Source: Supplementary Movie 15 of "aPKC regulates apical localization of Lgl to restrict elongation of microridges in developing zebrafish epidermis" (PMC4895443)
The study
Microridges are actin-based protrusions on the apical surface of squamous epithelial cells. The authors study how the polarity regulators aPKC and Lgl affect them in the periderm, the outermost epidermal layer of zebrafish embryos.

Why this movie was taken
It is the lgl1 knockdown half of a pair; Supplementary Movie 13 is the wild type over the same period. The embryo was injected with an lgl1 antisense morpholino and with a plasmid expressing LifeAct-TagRFP, an F-actin marker (greyscale, brighter means more F-actin), which labels clones of peridermal cells, so not every cell need be labelled. Live confocal imaging of an anaesthetised embryo, 63x oil objective, single panel, one frame per 12 min, 36 frames, 23 to 30 hours post fertilization. No clock or scale bar is visible in the frames supplied. The yellow box appears to mark the area enlarged in Supplementary Movie 16.

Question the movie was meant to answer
When Lgl1 is reduced, what do the apical actin structures of peridermal cells do over these hours, in shape, size and arrangement?

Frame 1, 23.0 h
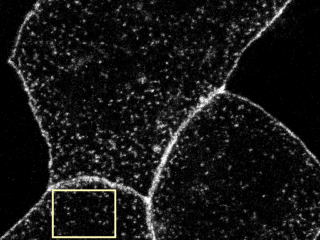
The zebrafish periderm is a sheet of flat epithelial cells sealed by junctions, with its apical surface facing the outside. On that surface, actin-filled protrusions form first as short pegs; from other work, pegs coalesce and lengthen into microridges (PMC7535935), the winding folds thought to help hold mucus. aPKC and Lgl oppose each other in polarised epithelia: aPKC phosphorylates Lgl and displaces it from the apical cortex, while Lgl acts basolaterally. In this epidermis aPKC restricts ridge elongation by controlling Lgl and non-muscle myosin II at the apical domain (PMC6704121), so lowering Lgl1 tests whether elongation needs it.

At 23 h the apical actin is mostly peg-like. LifeAct marks separate puncta scattered without obvious order, with only a few short rods or small clusters and no long ridges. In normal development puncta begin to elongate after about 12 h and ridges are prominent at cell boundaries by 18 h (PMC6704121), and one of the two labelled cells in the wild-type movie already carries many short rods at 23 h, so this surface may already lag. The large central cell carries its pegs densely, while its labelled neighbours have fewer or fainter ones, perhaps because of differences in maturation, plasmid expression or focal plane. Continuous F-actin belts outline the cells, so junctional actin is in place despite the knockdown. Belts look thickest where two labelled cells meet, probably because both contribute signal; the dark areas beyond are probably unlabelled cells.

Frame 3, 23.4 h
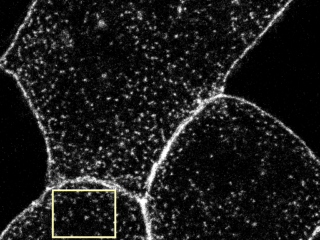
Over these 24 minutes the lgl1-knockdown cells stay at the peg stage. LifeAct still marks mainly separate puncta with no common alignment, and none has become a lasting ridge. A few short, thin actin strands lie beside the border between the central cell and its large neighbour, but similar ones were present at 23.0 h, so they are not evidence of elongation.

Individual pegs cannot be matched confidently from one 12-minute frame to the next. Their actin cores may be assembling, dissolving or moving within that time, as expected of a dynamic cortex, but small tissue movements would also scramble the pattern. In the large neighbour, the sparse zone changes position and puncta become clearer elsewhere, which suggests that focus on a curved surface explains part of its weaker labelling.

The junctional belts stay continuous while the borders and three-cell corners shift slightly, so the sheet remains joined as it moves or its cells adjust shape.

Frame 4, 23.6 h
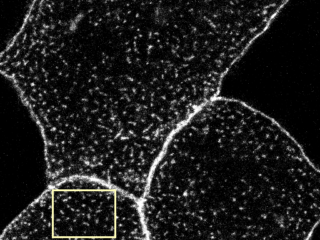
In the central lgl1-knockdown cell, some apical actin now takes the form of short rods, which could be pegs beginning to elongate or a passing fluctuation. LifeAct marks several discrete rods a little inside the border with the large neighbour, where puncta dominated 12 minutes ago. The rods point in different directions, which argues against tissue drift smearing round pegs during the scan. They could form by neighbouring pegs joining or by actin assembling along one side of a peg; this interval does not separate the two. As similar strands appeared earlier without lasting, the rods must persist or lengthen to count as early ridges.

The change is patchy, and most actin in this cell is still punctate. In the boxed cell the pegs become clearly brighter and more distinct, some slightly elongated, while the central cell's overall peg signal does not rise over the same 12 minutes. The boxed cell may be gaining F-actin in its pegs, or its surface may be coming into focus.

The junctional belts remain continuous while the border with the large neighbour shifts and bends slightly, so the cells keep adjusting shape without separating.

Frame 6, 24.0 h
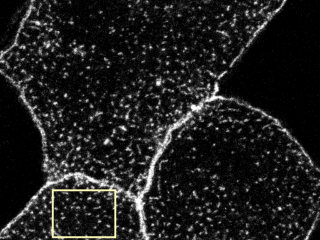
The rods in the central lgl1-knockdown cell do not last, so apical actin is still switching between pegs and short rods rather than building stable ridges. At 23.8 h several rods lay roughly parallel to the border with the large neighbour, but by 24.0 h the same region holds mostly puncta, a few brighter clumps and scattered short rods. Their filaments may disassemble or break up before they are stabilised, although a slight focus change could also alter which structures are seen.

The large neighbour now shows thin actin strands just inside its border, running alongside the junctional belt. They might be early ridges forming at the cell edge, where ridges normally become prominent first (PMC6704121), or cortical bundles associated with the junction; persistence would help to tell. The belts remain continuous but look more kinked, especially near the corners, suggesting locally uneven tension or cell movement while the sheet stays sealed.

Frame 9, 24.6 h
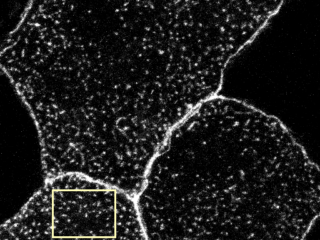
The lgl1-knockdown cells remain mainly at the peg stage, but the central cell now assembles longer, curved actin strands as well as straight rods. At 24.4 h LifeAct marks several bent strands among the puncta in the part of this cell nearest its two labelled neighbours. By 24.6 h they have given way to a hook-shaped strand and a fainter arc. Pegs may be linking in chains, or filaments may be forming in the cortex between them; because the arrangement changes within 12 minutes, these are not yet stable ridges.

In the large neighbour, strands beside the border with the central cell stay recognisable through most of the interval, then one lies against the belt as a small loop by 24.6 h. Their staying at the edge favours junction-associated bundles over early ridges, without settling it.

The central cell's border with the unlabelled cell bends inward above their shared corner with the large neighbour, probably through local tension or neighbour movement, while the belts stay continuous.

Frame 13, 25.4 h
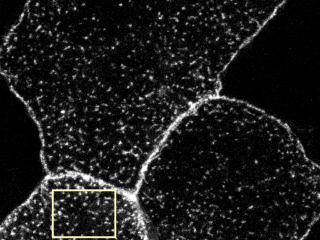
The lgl1-knockdown periderm is still at the peg stage after nearly two and a half hours, and the central cell's longer actin strands prove short-lived. The hook-shaped strand is lost by 24.8 h. LifeAct then marks new branched strands and rods elsewhere in this cell at 25.0 h, mostly puncta again at 25.2 h, and one small branched strand near the large neighbour at 25.4 h. The cell can therefore assemble elongated actin, but nothing accumulates into a ridge pattern. Turnover alone is not a sign of the knockdown: in normal zebrafish epidermis ridges also bend, break and reconnect within minutes while keeping their overall pattern (PMC4309568).

In the boxed cell, puncta brighten a further step at 25.0 h, continuing a rise that began around 23.4 h, while the large neighbour's puncta fade. Its pegs may be gaining F-actin, or more of its surface may have come into focus; its border with the large neighbour broadens into a diffuse band at the same time, suggesting a tilt of that junction or a focus change. The boxed cell's arched border with the central cell is flattening and becoming shorter, as though its junction were contracting or the cells on either side were pulling it straight.

The large neighbour's edge loop is gone by 24.8 h, and its border with the central cell straightens into a smoother arc along an intact junction.

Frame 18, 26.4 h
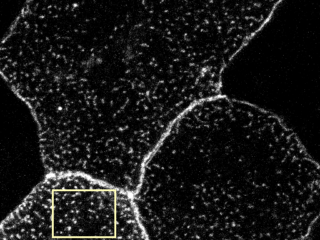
The central lgl1-knockdown cell makes another brief burst of elongated actin, but three and a half hours in, its apical surface is still dominated by pegs. LifeAct marks mostly puncta from 25.6 to 26.0 h. At 26.2 h branched and curved strands appear near this cell's corner with its two labelled neighbours, and by 26.4 h that region holds only puncta and short curved pieces. The repeated gain and loss fits filaments that link pegs and then disassemble within a frame or two, so elongated actin turns over faster than it accumulates. Whether Lgl1 loss causes that cannot be read from this cell alone.

One unusually bright punctum in the central cell stays recognisable throughout the hour, so at least some actin foci may outlast the strands.

The boxed cell also stays punctate apart from fleeting rods. Its border with the large neighbour sharpens again, supporting a temporary tilt or focus change rather than junction remodelling. The arch it makes against the central cell keeps flattening, while the border between the central cell and the large neighbour gains a sharp bend just above their shared corner, so tension along these continuous belts is probably uneven.

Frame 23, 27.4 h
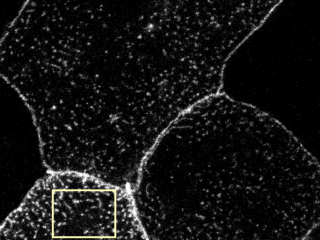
After more than four hours the boxed lgl1-knockdown cell, rather than the central one, assembles the most elongated apical actin, though pegs still dominate. From 26.6 h LifeAct marks short rods and bent pieces among its puncta, and the share of elongated structures stays raised until 27.0 h; they fall back largely to puncta at 27.2 h, then several rods and a curved strand appear at 27.4 h. This cell is probably now making the same brief peg-to-peg links, with no ridge pattern accumulating. The central cell stays mostly punctate, with only a small group of roughly parallel rods at 27.4 h, while its long-lived bright focus remains recognisable.

The corner shared by the three labelled cells changes more durably. Its compact actin spot frays into strands at 26.6 h, becomes a thick bar by 26.8 h and keeps that form. Actin may be reinforcing this vertex under tension, although a tilted junction could look similar. The central-boxed border that ends at this corner has lost about a fifth of its 23 h length and most of its arch, which fits sustained contraction or pulling at this junction. A loop inside the boxed cell's border at 27.2 h is gone 12 minutes later, so other edge strands remain transient.

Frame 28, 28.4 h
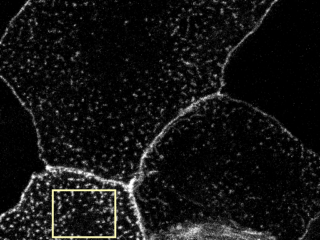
After more than five hours, the lgl1-knockdown cells still carry mainly separate pegs, and the boxed cell's burst of elongation has subsided. Its rods and curved strand give way largely to puncta by 27.6 to 27.8 h, and LifeAct then marks mostly discrete pegs through 28.4 h, with a few short strands at 28.2 h. Pegs therefore persist as a population while the links between them do not accumulate. The central cell shows only scattered short rods and strands at 28.4 h, and its bright focus, followed up to 27.6 h, can no longer be found.

The large neighbour's region gains something new: a dense band of roughly parallel actin fibres, first a haze at 28.0 h, brighter at 28.2 h and clearly fibrous by 28.4 h. It looks unlike pegs or ridges; it could be contractile or basal bundles in this cell, or actin in a deeper cell moving in or brought into focus by tissue movement.

The actin bar at the three-cell corner changes its tilt but is still there at 28.4 h, so the vertex keeps its actin concentration. The central-boxed border is now almost straight, and the belts stay continuous.

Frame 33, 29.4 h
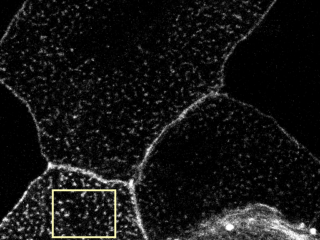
Nearly six and a half hours in, the lgl1-knockdown cells still keep their apical actin as pegs and very short rods, with no ridge network. LifeAct marks discrete pegs throughout the boxed cell in every frame, so this population is maintained without merging. The central cell carries many short rods at 29.4 h, but none approaches its earlier curved strands. The large neighbour's edge strands shrink to mostly puncta by 29.2 h, so these too were transient.

The fibrous actin in the large neighbour's region changes shape faster. A steady band until 28.8 h, it pushes out a ragged, pointed front by 29.2 h, then rounds into a smooth arc at 29.4 h, with bright foci nearby. This resembles a spreading and retracting lamella, favouring a motile deeper cell over stress fibres in the large neighbour, though its depth is not shown.

The boxed cell's kinked border with its unlabelled neighbour straightens, probably as junctional tension evens out, while the belts stay continuous.

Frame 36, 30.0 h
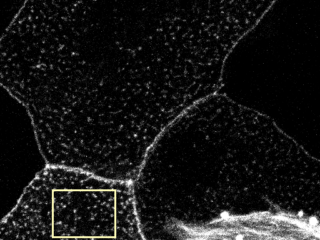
The lgl1-knockdown periderm ends its seven hours still at the peg stage. LifeAct marks mainly separate puncta in the boxed cell throughout. The central cell and large neighbour add only short rods and a few bent strands at 30.0 h, of the kind that came and went before. Pegs are therefore maintained with Lgl1 reduced, but elongated actin does not accumulate into ridges. That argues against Lgl1 simply holding elongation back and fits a need for it in joining or lengthening pegs, in keeping with aPKC restricting elongation through control of apical Lgl (PMC6704121). The wild-type movie gives only partial support. By 30.0 h two of its labelled cells carry long ridges, but these are daughters of a cell that divided at about 28 h, and normal ridges dissolve before division and reassemble quickly afterwards (PMC4309568). Its undivided labelled neighbour still has mainly pegs and short rods, only somewhat more elongated than here. No knockdown cell in view divided.

The fibrous actin structure keeps remodelling. Its dome broadens and brightens into dense, parallel bundles by 29.8 h, with a ragged tip at one end, and then its edge flattens and sends out a short spike by 30.0 h. Such bundling and protrusion still suits a motile or contractile deeper cell, probably not ridge assembly. The periderm's junctional belts stay continuous beside it.

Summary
The periderm is a sealed sheet of flat cells whose apical cortex builds short actin pegs. Other work shows that pegs coalesce and lengthen into microridges (PMC7535935), and that aPKC restricts this elongation by controlling Lgl and myosin II at the apical domain (PMC6704121). Lowering Lgl1 tests whether elongation needs it.

At 23.0 h LifeAct marked mostly separate, unaligned puncta inside continuous junctional belts. The central cell repeatedly made rods and curved or branched strands (23.6–24.0, 24.4–25.0 and 26.2–26.4 h), and the boxed cell did so at 26.6–27.4 h. Most lasted a frame or two, then gave way to puncta. Pegs in the boxed cell brightened from about 23.4 to 25 h and stayed bright while those of the other two cells faded, through F-actin gain or better focus, but they remained separate. At 30.0 h all three labelled cells still carried pegs and short rods.

Meanwhile the arched border between the central and boxed cells flattened and lost about a fifth of its length, and an actin bar formed at the three-cell corner from 26.8 h, without the sheet opening. From 28.0 h, bright fibrous actin, probably from another cell, appeared in the large neighbour's region and kept remodelling.

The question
With Lgl1 reduced, apical actin stays mainly as separate pegs for seven hours. Some lengthen briefly into rods or curved strands, but these do not last, align or join into a ridge pattern. The frames at 23.0, 25.4, 28.4 and 30.0 h show the persistent pegs; 24.0 h and the intervals above show transient elongation.

The movie answers the descriptive question fairly clearly, but the role of Lgl1 only partly. In the wild-type movie the boxed cell already has many short rods at 23 h and its structures are two to three times as often elongated as here, which fits a need for Lgl1. But its long ridges appear after that cell divides at about 28 h, and normal ridges dissolve before division and reassemble quickly around it (PMC4309568). Its undivided neighbour stays mostly pegs and short rods, only somewhat more elongated than the knockdown cells. No knockdown cell in view divides, so division, delay, partial knockdown and cell-to-cell variation are not separated from the loss of Lgl1. Focus changes, 12-minute sampling and fading signal prevent reliable measurement of individual peg growth or number.

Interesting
First, elongated strands form and vanish within about 12–24 minutes. Turnover itself is not special to the knockdown: at first, peg patterns in either movie are nearly unrecognisable from one frame to the next. By the last hour and a half the wild-type pattern persists between frames and the knockdown pattern does not, so stabilisation may be what is missing. I am moderately sure of the difference, but fading lowers the match here and Lgl1 as the cause is unproven. Faster z-stacks, tracking and Lgl1 rescue in undivided cells would test this.

Second, the fibrous actin that appears from 28.0 h changes from a band to a pointed front, an arc and then a spiked edge by 30.0 h, with bright round foci beside it. It could be a migrating or contracting deeper cell, or one leaving or entering the epithelium. I am confident that it remodels, but not of its identity. Depth sections with membrane and cell-type markers would show it.

Third, the central-boxed border flattens steadily from 23 to 28 h while its three-cell corner gathers actin. The border with the large neighbour behaves differently, bending and straightening without a lasting trend. I am confident of the shape change; contraction of this junction is a guess, as pulling by surrounding cells would look the same. Cortical contraction aids peg coalescence in normal periderm (PMC7535935), yet no ridges follow here. Myosin imaging and laser cutting would test tension.

